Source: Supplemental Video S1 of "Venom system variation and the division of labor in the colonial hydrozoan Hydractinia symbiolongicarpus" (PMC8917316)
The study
The authors ask how stinging capsules (nematocysts) and venom-like genes are distributed among the polyp types of one colony: gastrozooids (feeding polyps, the only type with a mouth, with filiform tentacles), gonozooids (reproductive polyps) and dactylozooids (predatory polyps). Polyps are joined by canals called stolons. They count nematocyst types, make a fluorescent nematocyst reporter line and compare gene expression.

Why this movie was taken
To record feeding behaviour alongside the nematocyst counts. Gastrozooids are filmed with 1-day-old brine shrimp nauplii (Artemia sp.) as prey. It is a single colour view of a colony against a dark background; no fluorescent marker is described for this movie, so colours should not be read as reporter signal. The colony's genotype and sex, the surface it grows on, magnification, frame interval and total duration are not stated; no clock or scale bar is visible in the first and last frames.

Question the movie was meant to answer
What do the feeding polyps in a colony do when small live prey is available, and what happens to the prey?

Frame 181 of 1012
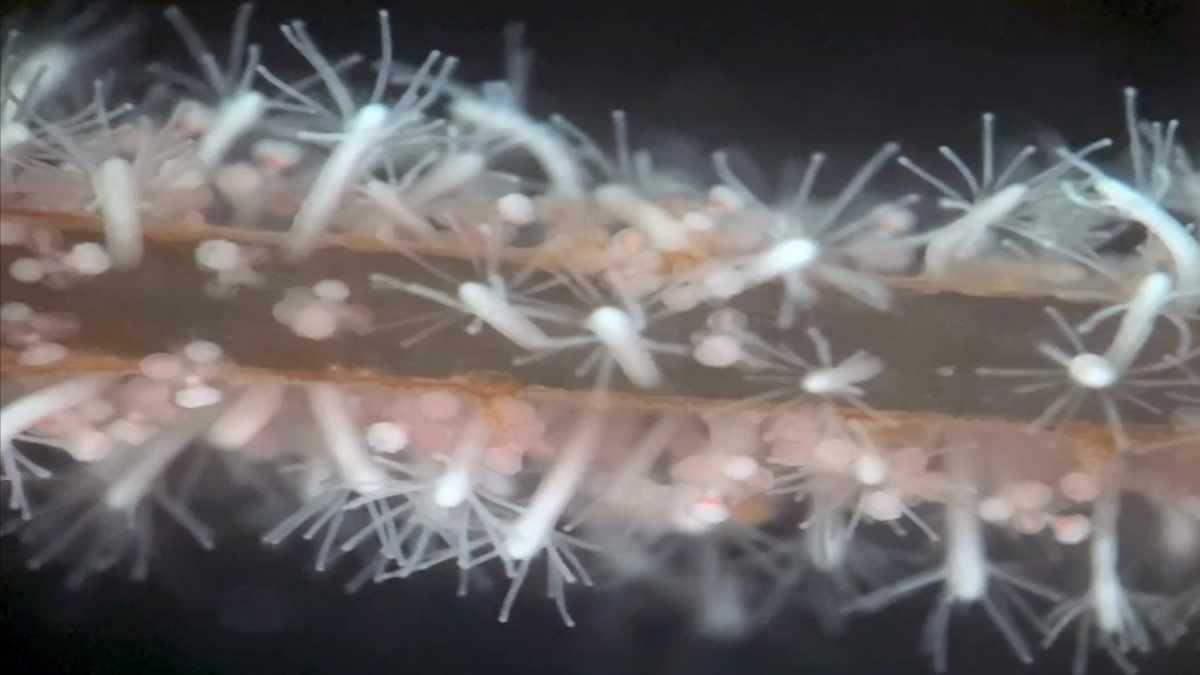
This *Hydractinia* colony divides its labour among genetically identical polyps. The gastrozooids catch and swallow food: slender, pale columns, each with a ring of filiform tentacles around a bright, dome-like hypostome where the mouth opens. Between them, shorter gonozooids carry clusters of round gonophores and, lacking a mouth, depend on food made by their neighbours. From other work, stolonal canals link the polyps' gut cavities and share digested nutrients through the colony; here the tan tissue along the substrate edges is probably stolonal mat. I cannot confidently pick out a dactylozooid. In this species they form only at the aperture of a shell occupied by a hermit crab (PMC9959030), and this narrow, flat support does not look like one.

The hunting weapons differ along each gastrozooid. Its tentacles carry mostly adherent desmonemes, thought to lack toxin, with fewer small euryteles; small euryteles also ring the mouth, where they may concentrate venom delivery (PMC9959030). Tentacles should therefore mainly snare prey, and contact with the mouth may help subdue it. Adding live *Artemia* nauplii tests that sequence; individual discharges are too small to see at this scale.

For now, the gastrozooids appear poised to hunt. Most columns are extended and their tentacles splayed outward, which widens the capture area, while a few columns curve, perhaps from ordinary bending. I see no nauplius clearly held on a tentacle, and no column obviously distended by a meal, so this frame serves as a pre-capture baseline.

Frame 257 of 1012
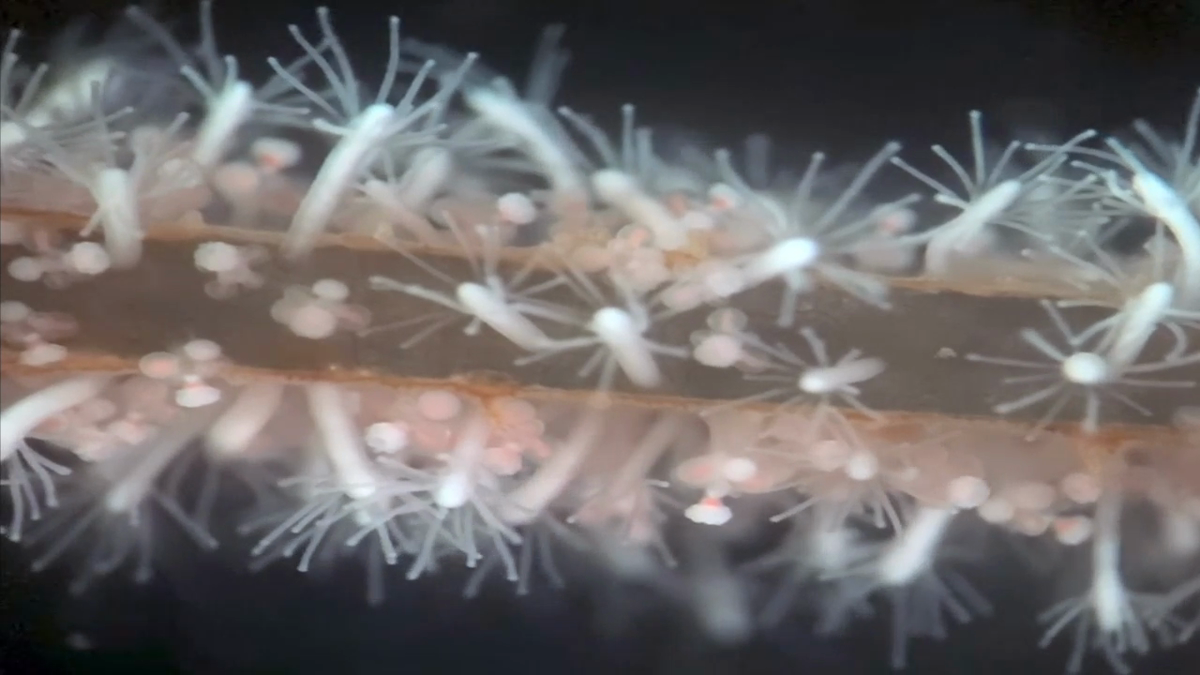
Individual gastrozooids are now moving on their own while most of the colony stays extended, so this looks like local polyp behaviour rather than a colony-wide alarm contraction. Along the lower edge, one gastrozooid swings its column steadily toward its neighbours, tentacles still spread. Another farther along changes later and faster, its column looking shorter and its crown leaving focus, so it has either contracted or bent away. On the upper side, two curved columns straighten. In hydrozoans, ectodermal epitheliomuscular cells contracting along one side bend the column against its fluid-filled gut, and contraction all round shortens it.

A gonophore cluster also shifts sideways toward the base of the swinging gastrozooid, so its gonozooid is bending or being pulled.

The blurred orange-brown body among the gonophores in the previous frame soon vanished; it was possibly a passing nauplius. No polyp visibly holds or swallows prey, so a response to prey and spontaneous bending both remain possible.

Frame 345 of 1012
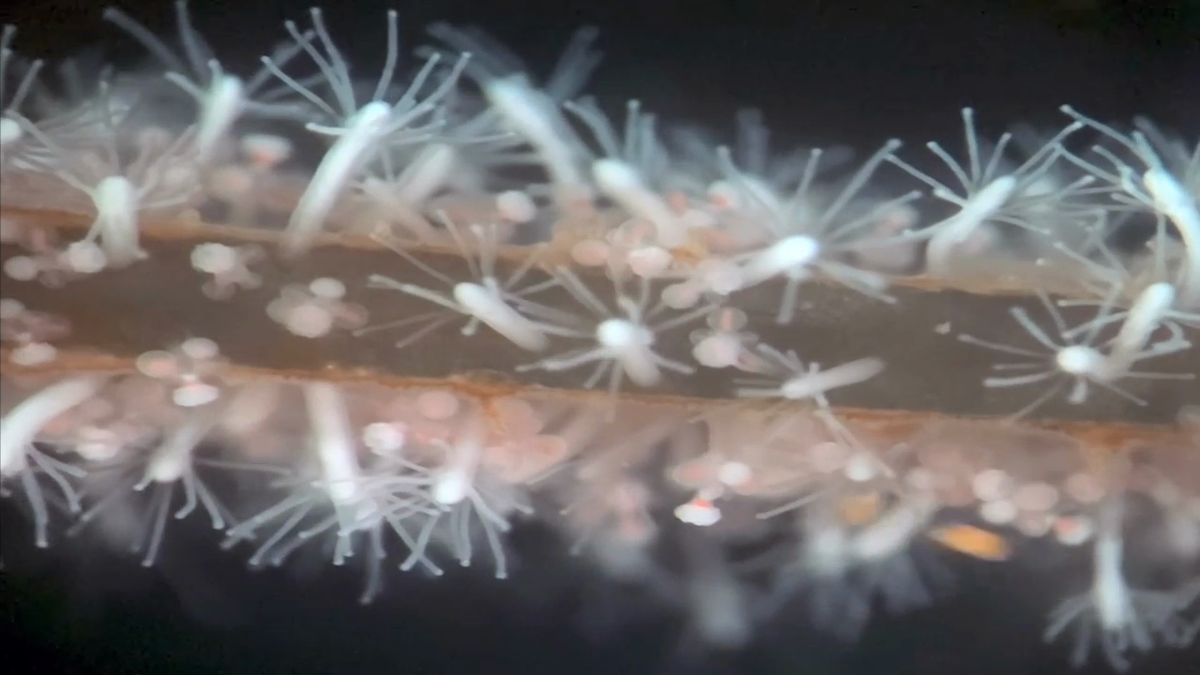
Prey is now unmistakably within reach of the gastrozooids, though capture is not yet shown. Two orange bodies, almost certainly *Artemia* nauplii, appear midway through the interval; the colour probably comes from carotenoid-rich yolk. One passes the crown of a lower-edge gastrozooid, moves inward toward the gonophores, then barely advances and loses focus. It may have been snagged by tentacles, but could equally be pausing or swimming behind the polyps. By the end, a nauplius lies beside the same column, with no tentacle clearly holding it.

That gastrozooid's crown had already begun drawing toward the colony before any nauplius was visible, and a small polyp on the substrate had tilted its mouth aside. Touch by a visible nauplius therefore cannot explain the start of these movements. Spontaneous muscle activity, water movement or dissolved prey cues remain possible. Distant polyps stay extended, so any response is local.

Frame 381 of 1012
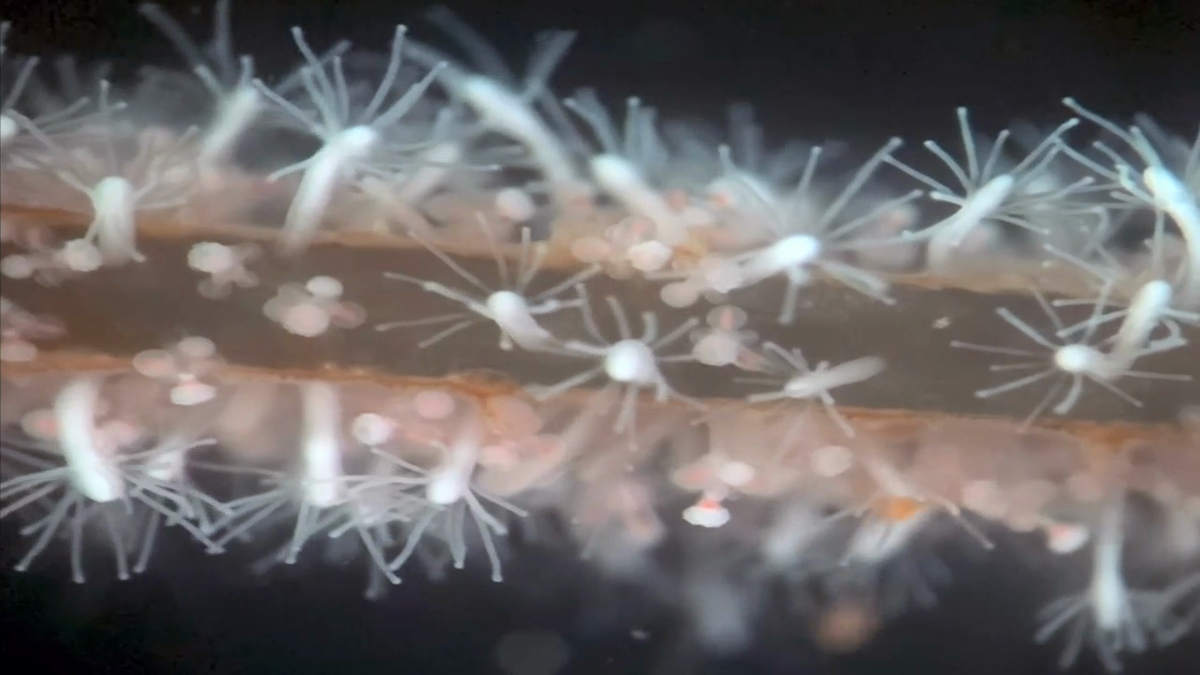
A gastrozooid on the near face of the lower edge has probably caught a nauplius and is bringing its mouth to it. The nauplius last seen blurred among the gonophores comes into focus there and shifts only slightly. This small polyp, its mouth pointing toward us, holds still until about frame 357; its column then extends, and from about 369 its rounded mouth end lies against the prey with its tentacles splayed around both. The second nauplius darts away, loops back and remains free. That contrast favours the snagging suggested earlier over a pause in swimming, probably by adherent tentacle nematocysts, though discharge is invisible here. The authors' legend for this video describes a brief touch by the extended mouth that appears to paralyse or kill the shrimp, and this approach fits it. Overlap in depth could exaggerate the contact, and I see no mouth opening around the prey.

Far along the same edge, another gastrozooid steadily swings its column through a wide arc until its crown overlaps its neighbour's. No prey is visible there, so this bend, probably from one-sided ectodermal contraction, could be spontaneous searching or a response to dissolved cues. Most other polyps remain extended, so the catch triggers no colony-wide contraction.

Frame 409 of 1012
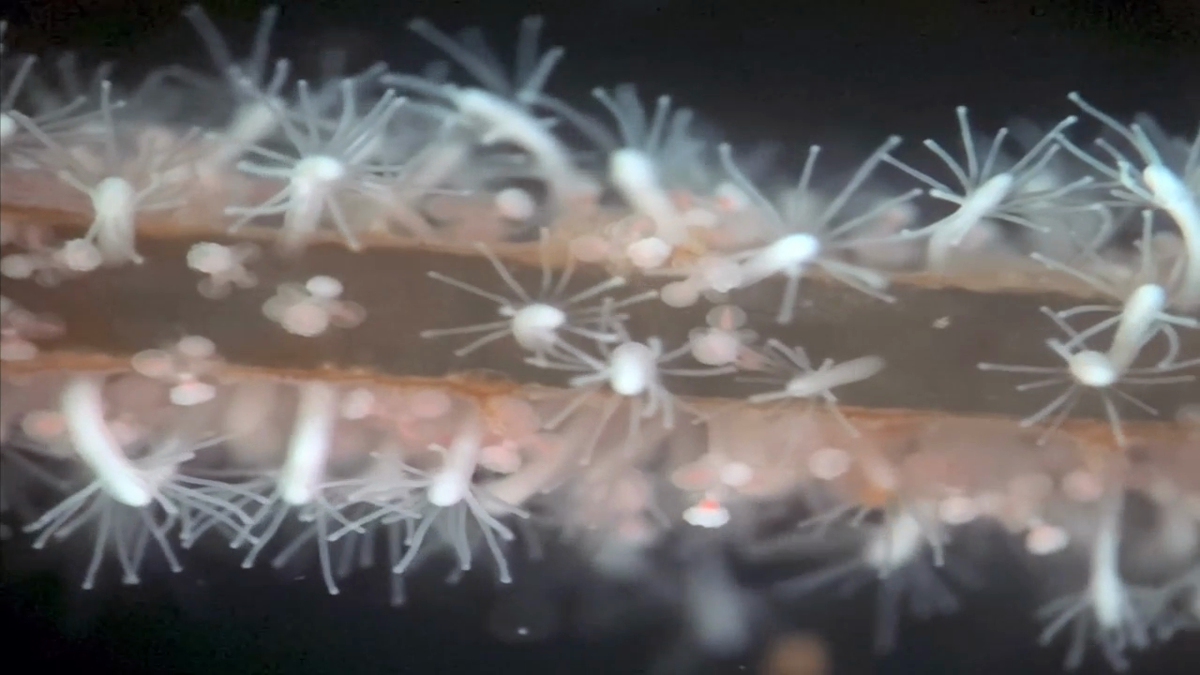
The lower-edge captor keeps its mouth end against its nauplius. The prey stays at the tip of the column, inside the ring of tentacles, while its visible patch shrinks and dulls. A larger, blurred gastrozooid behind it swings its pale crown forward beside the catch; this is a separate polyp, so its movement says little about feeding. Shrinkage of the patch fits the mouth end or tentacles folding over the prey, the whole group sinking out of focus, or early ingestion, and I see neither a gaping mouth nor a clear bulge. The second nauplius drifts slowly outward, blurred, with no visible capture.

Elsewhere, gastrozooids without visible prey keep bending. Two lower-edge neighbours gradually lean toward each other until their tentacles interlace; an upper-edge polyp tips its crown inward, and one on the substrate rotates its mouth outward. Most gonophores stay put, so water flow or camera drift is unlikely to explain this. Asymmetric muscle contraction probably drives these bends, which lack a shared direction and could be spontaneous searching or responses to dissolved prey cues.

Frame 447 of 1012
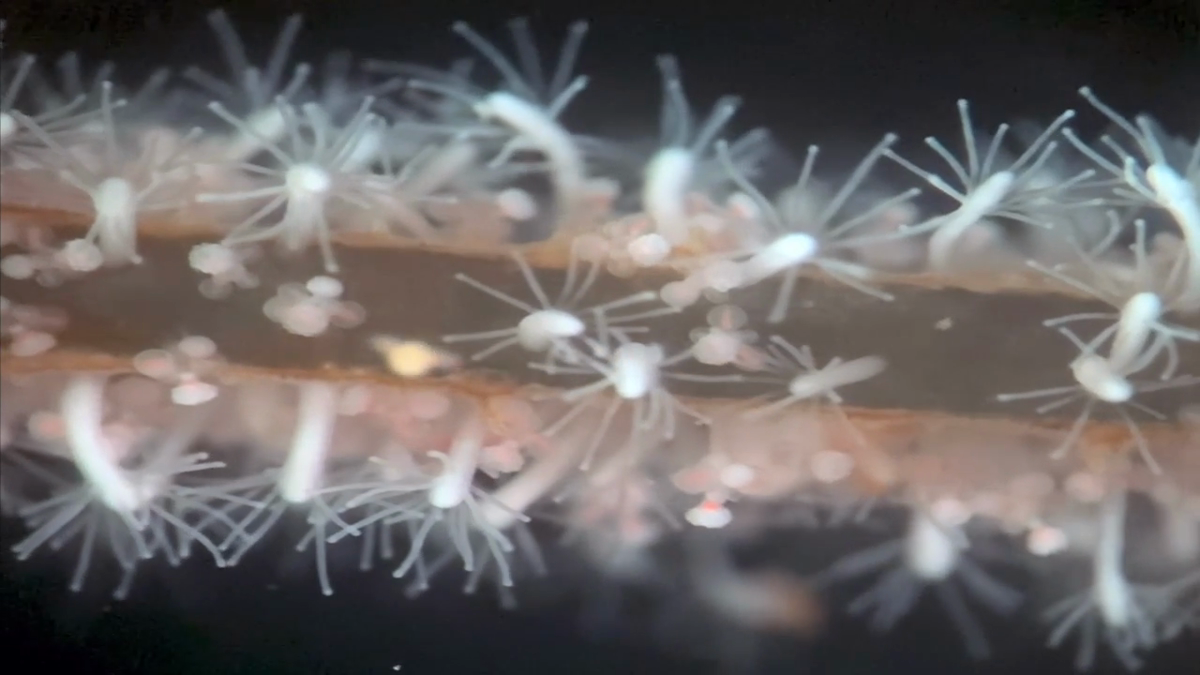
An encounter is not always enough for capture. A nauplius enters from the far end, sweeps across the crowns of two neighbouring substrate gastrozooids and continues along the substrate, slowing as it goes. Their tentacles stay spread and do not fold after it. It probably swam above them, since it blurs and covers part of a crown, so nematocytes may never have received firm contact. One of these polyps had begun turning its mouth before this nauplius appeared, so the pass did not start that bend.

The blurred nauplius beyond the lower edge has probably been caught. It meets the tip of an out-of-focus gastrozooid whose column, until then pointing outward, curves round with the prey at its end. That fits a catch followed by a bend back toward the colony, though overlap in depth could mimic contact.

The first lower-edge captor still shows a fading trace of prey at its mouth end. The crown turning outward beside it, tentacles spread and empty, belongs to the polyp behind, so it is no sign of escape or of a finished meal.

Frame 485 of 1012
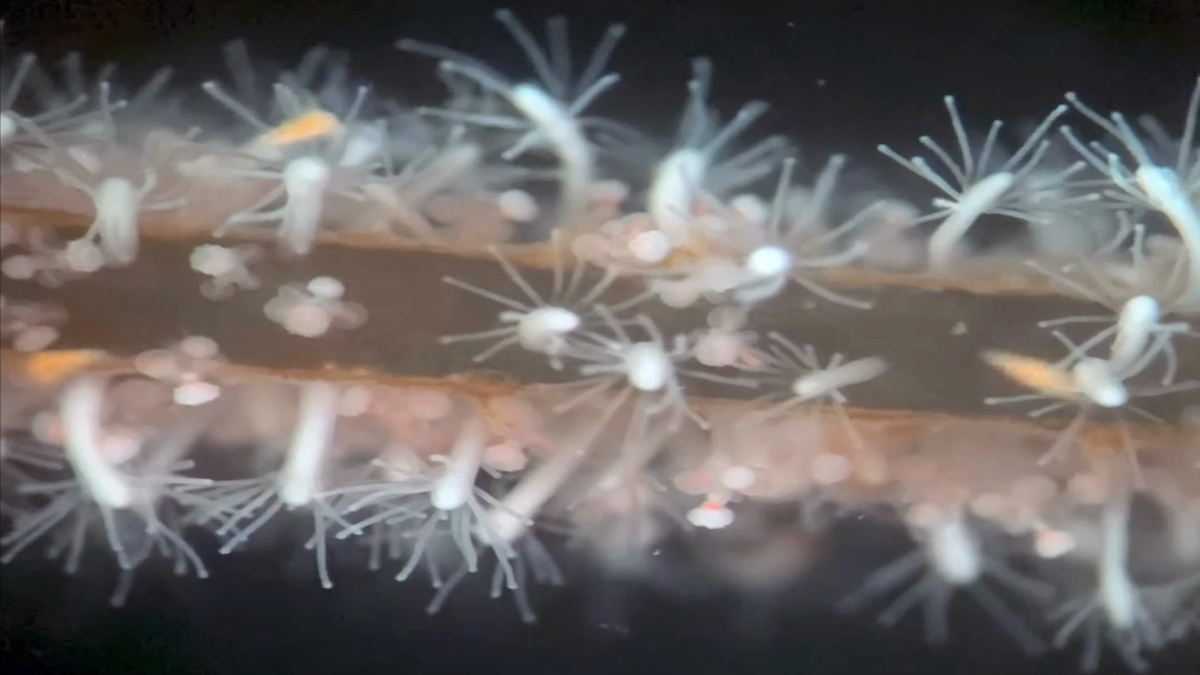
Encounters are multiplying, and an upper-edge gastrozooid may now have caught a nauplius. Two fresh nauplii sweep over the substrate polyps. One crosses to this gastrozooid's crown and stops among its tentacles, turning in place rather than crossing on. The column holds its position on arrival, and only at the end does its mouth begin to tip toward the prey side. That pattern fits tethering by nematocyst threads while the nauplius still moves, but no discharge, mouth opening or swallowing is visible, and a brief pause would look similar.

The other newcomer slows as it passes along the lower-edge column bases, outside most of the spread tentacles, and is not visibly held. The earlier slow swimmer also leaves uncaptured, supporting a pass without firm contact. Another nauplius has just reached the crown of a far-end substrate gastrozooid.

Beyond the lower edge, the out-of-focus gastrozooid curls steadily inward until its prey-bearing tip points back at the colony, and prey and tip blur together. Bringing a catch inward is the bend the authors describe for this behaviour; defocus hides whether the mouth touches the prey. Most polyps stay extended, so responses remain local.

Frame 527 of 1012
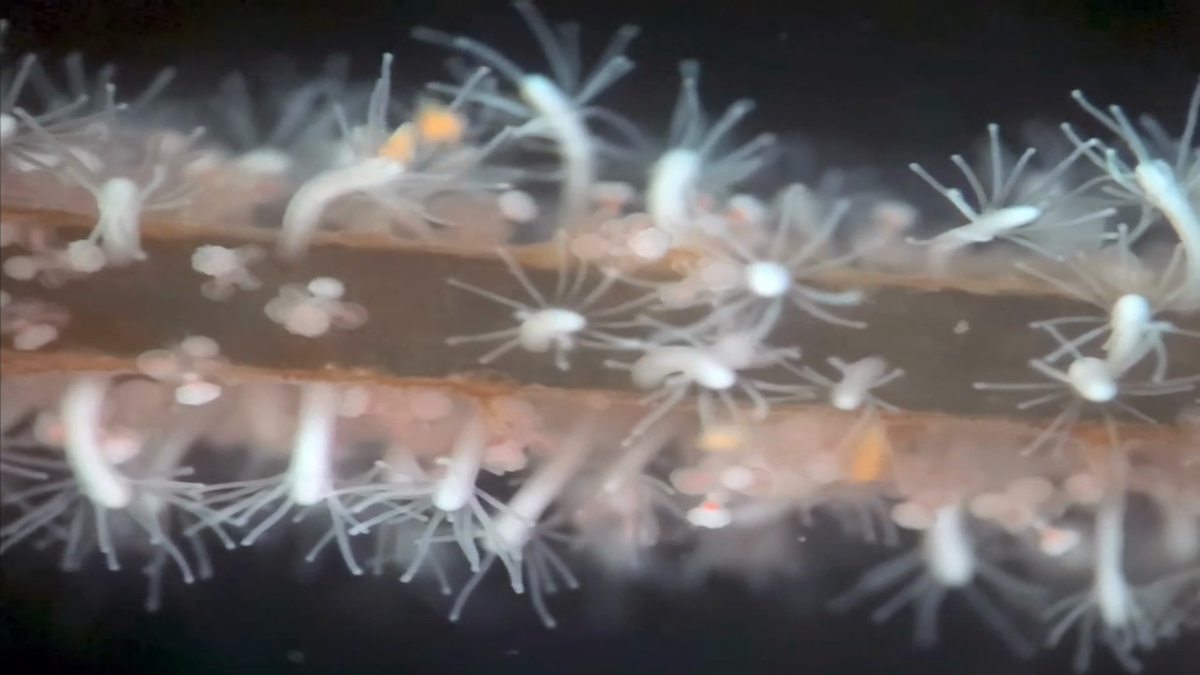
The upper-edge gastrozooid now looks like a genuine captor, with a bend that follows contact. Its nauplius had already been among the tentacles for more than ten frames when the column began to swing, and it then bends steadily toward the far end, carrying the nauplius with the crown. By about 521 the mouth end lies against the prey. Less of the prey shows as the bend deepens, from rotation, tentacle cover or early ingestion; no mouth opening is visible. One-sided ectodermal contraction probably drives the bend, and touch by the mouth, ringed with venom-bearing euryteles (PMC9959030), may be what subdues the animal. Late on, a second nauplius reaches the same crown after crossing the substrate past two gastrozooids that fail to stop it. One of these was already leaning before it arrived, so contact did not start that movement.

A small substrate gastrozooid may also have prey: a nauplius slows abruptly beside it, then only pivots while the polyp shortens in view and tips its mouth that way. Holding is unproven. The nauplius previously at the far-end crown leaves it, and the one along the column bases disappears from view, so neither polyp visibly keeps prey.

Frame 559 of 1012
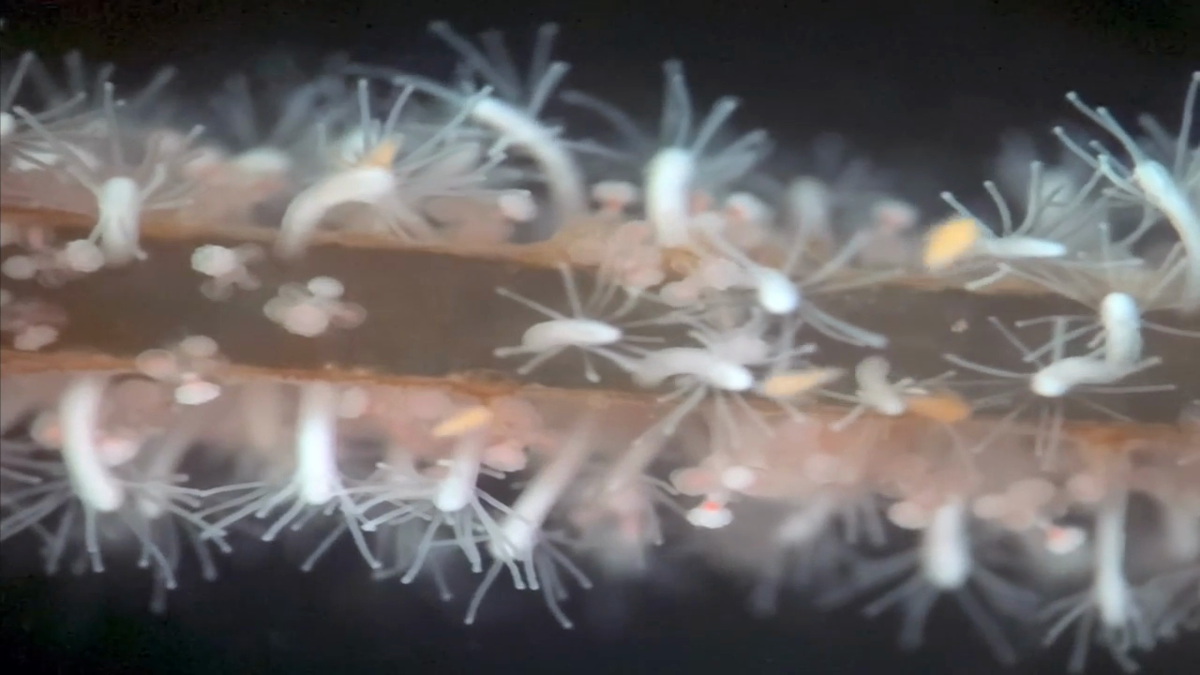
The small substrate gastrozooid now looks like a second likely captor. One end of its nauplius stays by the polyp's tentacles while the body swings from pointing outward to lying along the substrate edge, as a tethered animal would. The polyp curves that way, its mouth end coming up to the near end of the prey, but no mouth opening or swallowing shows.

At the upper-edge captor, the second nauplius swims off while the first stays at the crown, strengthening the tethering reading; its arched neighbour leans steadily toward that crown, perhaps by chance or in response to prey cues.

Two fresh nauplii arrive late from the far end. One crosses to another upper-edge gastrozooid's tentacles, too recently to call held. The other slips past the small captor and reaches the next crown. One of a pair of far-end substrate gastrozooids stretches toward the small captor and its prey, while its upright partner stays in place. It was already drifting slowly that way before the newcomers passed and speeds up around then, so their passage did not start the bend; cues from the held prey, water movement or spontaneous bending are possible. Another nauplius slows near a lower-edge column, without visible capture.

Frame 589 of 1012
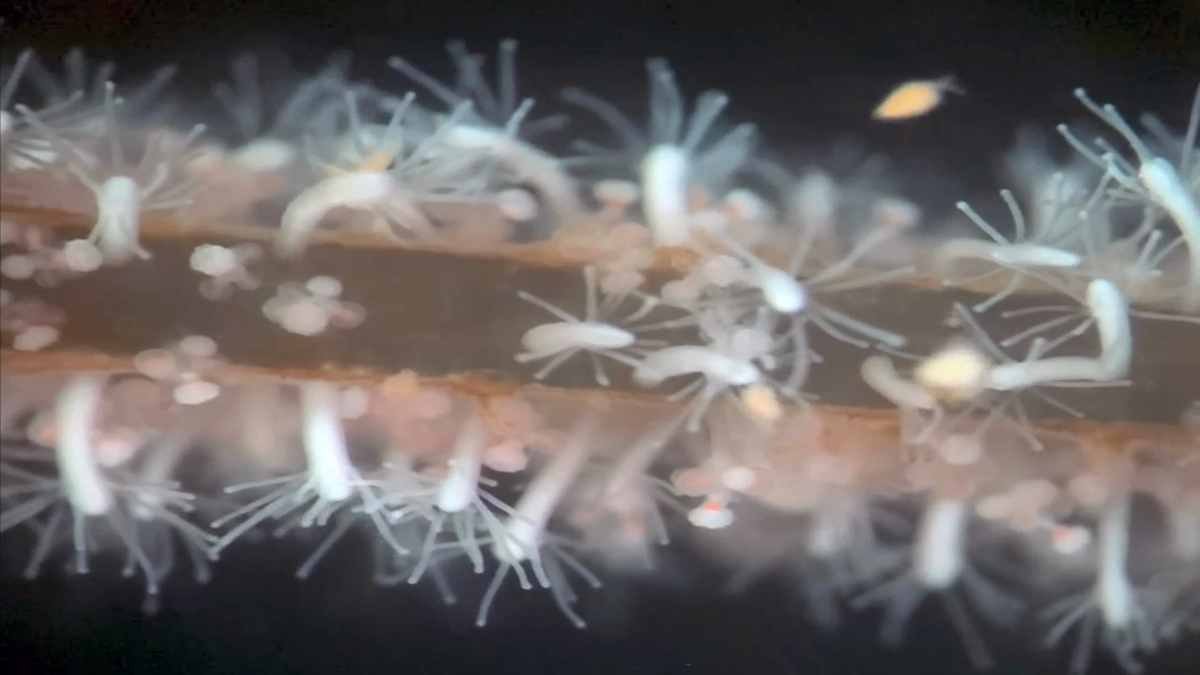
A central substrate gastrozooid has probably snagged the nauplius that had just reached its crown. The prey stops crossing and only pivots there, drawing slightly closer, as expected if nematocyst threads hold one part of a still-moving body. By contrast, the nauplius at the far-end upper-edge gastrozooid swims free into open water, so that brief contact did not secure it.

The small captor keeps its nauplius until a newcomer passes in front, hiding whether it has begun feeding. That newcomer slows beside the crown of the bent neighbouring gastrozooid, but its blur suggests it may be swimming above the polyps. The neighbour was already extending steadily toward the small captor before it appeared, perhaps drawn by cues leaking from wounded prey, or simply searching.

The upper-edge captor still holds its prey while its arched neighbour lowers its crown further toward it. No swallowing is visible anywhere, suggesting that holding lasts much longer than snagging.

